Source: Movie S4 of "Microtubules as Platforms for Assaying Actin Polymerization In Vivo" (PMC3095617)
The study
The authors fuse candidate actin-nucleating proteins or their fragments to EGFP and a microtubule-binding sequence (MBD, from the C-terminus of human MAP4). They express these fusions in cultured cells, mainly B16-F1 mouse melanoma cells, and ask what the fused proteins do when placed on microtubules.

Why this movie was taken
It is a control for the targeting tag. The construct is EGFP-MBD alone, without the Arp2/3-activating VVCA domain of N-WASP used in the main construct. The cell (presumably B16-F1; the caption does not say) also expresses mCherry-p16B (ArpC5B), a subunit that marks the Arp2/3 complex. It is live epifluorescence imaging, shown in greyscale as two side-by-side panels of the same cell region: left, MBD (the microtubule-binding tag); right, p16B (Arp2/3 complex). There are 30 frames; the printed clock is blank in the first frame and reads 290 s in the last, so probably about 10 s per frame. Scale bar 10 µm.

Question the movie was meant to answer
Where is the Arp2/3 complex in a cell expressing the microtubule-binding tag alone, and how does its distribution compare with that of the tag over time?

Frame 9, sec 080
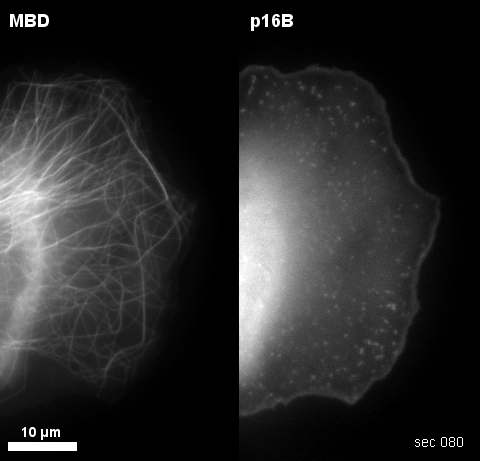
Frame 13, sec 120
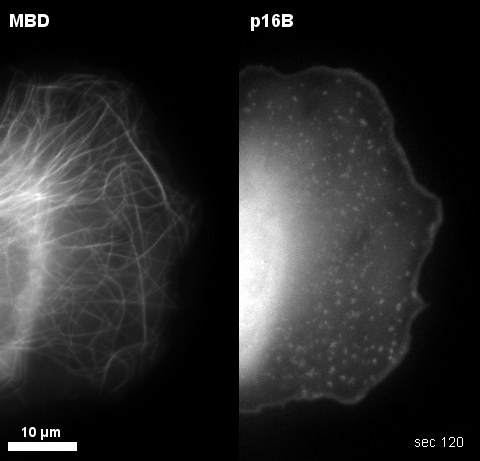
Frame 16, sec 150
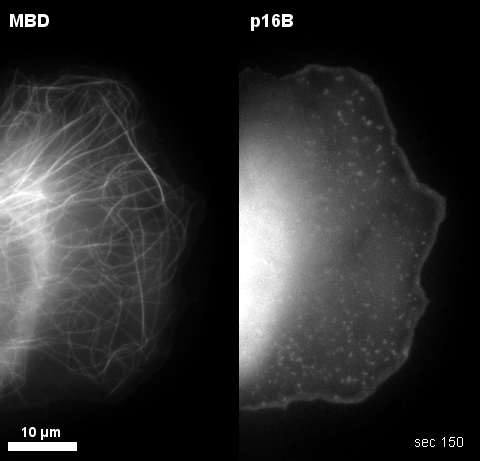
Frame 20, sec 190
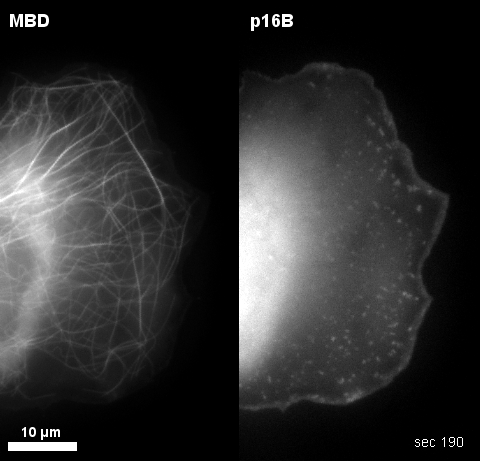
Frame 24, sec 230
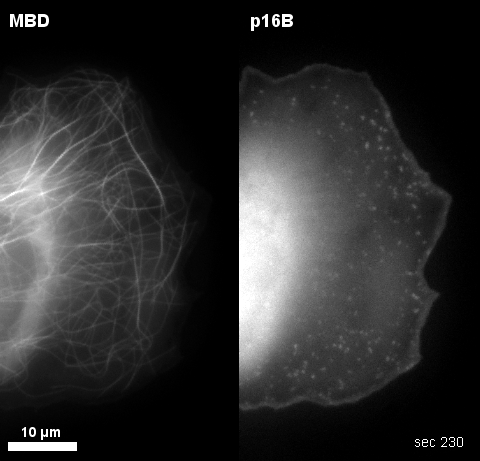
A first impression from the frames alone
Microtubules coil in a zone whose two borders move toward each other. Seen: the perinuclear microtubule band moves forward by about 1.5–2 µm (earlier notes). The upper-right peripheral bundle and the long, nearly straight filament or bundle inside the right edge both drift inward by roughly 1–1.5 µm (by eye). The large loop, bent strands and peaked arch lie between them. Known: microtubules buckle under axial compression, and actin flow can carry them inward. Inference: shortening of this zone stores excess microtubule length as loops. The opposite motions argue against stage drift. The loop is already visible near 80 s, before most of the body movement, so convergence cannot be its only cause. Bundling or stabilisation by expressed MBD could also favour loops, so the tag may be neutral for Arp2/3 but not for microtubule mechanics.

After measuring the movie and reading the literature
Microtubules converge, but compression coiling is unproven
In one spreading cell the outer microtubules drift inward while the nucleus moves outward, but the apparent microtubule "loop" between them is several crossing filaments, and its bending tracks the narrowing only for part of the movie.

What drives these movements cannot be tested here: this cell has no actin label, no motor inhibition and no marks on filaments. What follows concerns one cell.

In it, peripheral and perinuclear microtubules really do approach each other. The upper-right bundle moves inward 1.15-1.64 µm at 6 of 6 rows, and the filament inside the right edge 0.66-1.73 µm at 7 of 7, while the perinuclear band and nuclear border move outward 1.0-2.3 µm. Their separation shrinks 16-23% at 3 of 3 lower rows. The cell edge advances 2.3-3.5 µm at three of the rows measured. Opposite motions exclude drift, and patch flow agrees in direction.

The further claim, that converging borders coil the microtubules, is not supported, though not excluded. At loop height the inner half is static and only the outer half moves inward (difference -1.38 µm, 95% interval -1.95 to -0.80). Loop and bundle move inward together, but with an interval about 2 µm wide that leaves room for local shortening. Enhanced frames show that the loop is not one filament: an arch, the hooked bundle end and a sagging strand cross to give a closed outline, and the arch's left limb is nearly straight in the last two frames.

Curvature gives a mixed answer. In the lower zone, which narrows most, it is flat. In the loop zone it rises as the bundle moves inward in frames 1-22 (rho -0.59 and -0.44), which favours compression, then falls while narrowing continues; across the movie and after detrending the link is not significant. The measure responds poorly to bends imposed on this crowded network. The sagging strand and hooked bundle may be real local buckles.

The likeliest reading is ordinary: lamellar microtubules ride inward, probably on actin flow, while the nucleus moves forward, and crossing filaments bend, straighten and turn over. Inward drift recurs in 1 of 3 other movies (S3); S6 narrows only because its perinuclear network advances; S5 is mixed; two-sided convergence recurs in none. Whether the MAP4 tag changes bending is untestable, since every movie opened carries it.

The source paper uses this movie, and a still in Figure S1B, only to show absent Arp2/3 recruitment; Figure S2 does the same for the MBD-VV cells. Flow-driven microtubule buckling is already described, as PMC4790857 states while showing a dynein-driven alternative. Little remains as new.

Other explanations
1) Compression between converging borders buckles microtubules into the loop (first reader). For: 16-23% narrowing in the lower zone and one-sided inward motion at the loop; loop-zone curvature follows bundle position in frames 1-22; a strand sags and the bundle end hooks. Against: inner border static at loop rows; curvature flat in the zone that narrows most, so the link appears in 1 of 2 zones and for part of the movie; not significant after detrending; curvature falls at the end while narrowing continues. Timing is not decisive: by frame 13, when the arch is clear, the bundle had already moved 0.4-1.1 µm, a third to two thirds of its total. As main cause of the loop 20%; as a local contributor 40%.
2) Motor-driven pinning and pulling, or plus-end growth, curls filaments locally. For: shown in LLC-PK1 cells by PMC4790857; bends here form and straighten within minutes. Against: not testable without marks. About 30% as a contributor.
3) MBD bundling or stabilisation favours curved filaments. For: PMC10232483 states MAP4 MBD fragments bundle microtubules; thick bundles are seen. Against: every movie opened carries an MBD tag, so there is no comparison. Cannot tell.
4) Drift, focus or splice. Opposite motions reject drift; gradient sharpness stays 14.2-15.3. The larger changes at frames 13-14 and 24-25 do not reverse the tracked trends. Under 3%.

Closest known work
PMC4790857 (opened, passages read) is nearest: in LLC-PK1 cells local bends form by dynein transport towards pinning points and later relax; its introduction says actomyosin retrograde flow can buckle microtubules, citing Waterman-Storer and Salmon 1997 (retrograde flow of lamellar microtubules) and Gupton et al. 2002 (converging F-actin breaks microtubules). Same: microtubule transport and bending between the periphery and cell body. Differs: here no actin or motor test. What is left as new: only one cell's measured nuclear advance and narrowing, without an established effect on bending. Those two cited papers were not found or could not be opened.
PMC11697242 (opened): reviews buckling; average microtubule curvature in fibroblasts largely independent of actin and vimentin; image shape analysis, not convergence over time.
PMC10232483 (opened): MAP4 MBD fragments bundle microtubules; tau-bound ones are straighter than MAP4-bound ones.
PMC2695801 (Bicek 2009): not available.

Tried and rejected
Global registration did not run; replaced by opposite-motion and patch-flow tests. Low-threshold contours of the perinuclear band were unusable (jumps up to about 40 px with brightness). All-ridge curvature was dominated by crossings; its straight-line control wrongly read 0.29 per µm because noise ridges were included. Minimal-path arch traces at frames 23 and 25-28 cut across partners. The warp positive control was weak. An earlier statement that mid-zone microtubules everywhere keep pace with the bundle was dropped after checking rows 250 and 300. Timing of the arch was dropped as decisive evidence against compression. S5 was dropped as support for shortening.

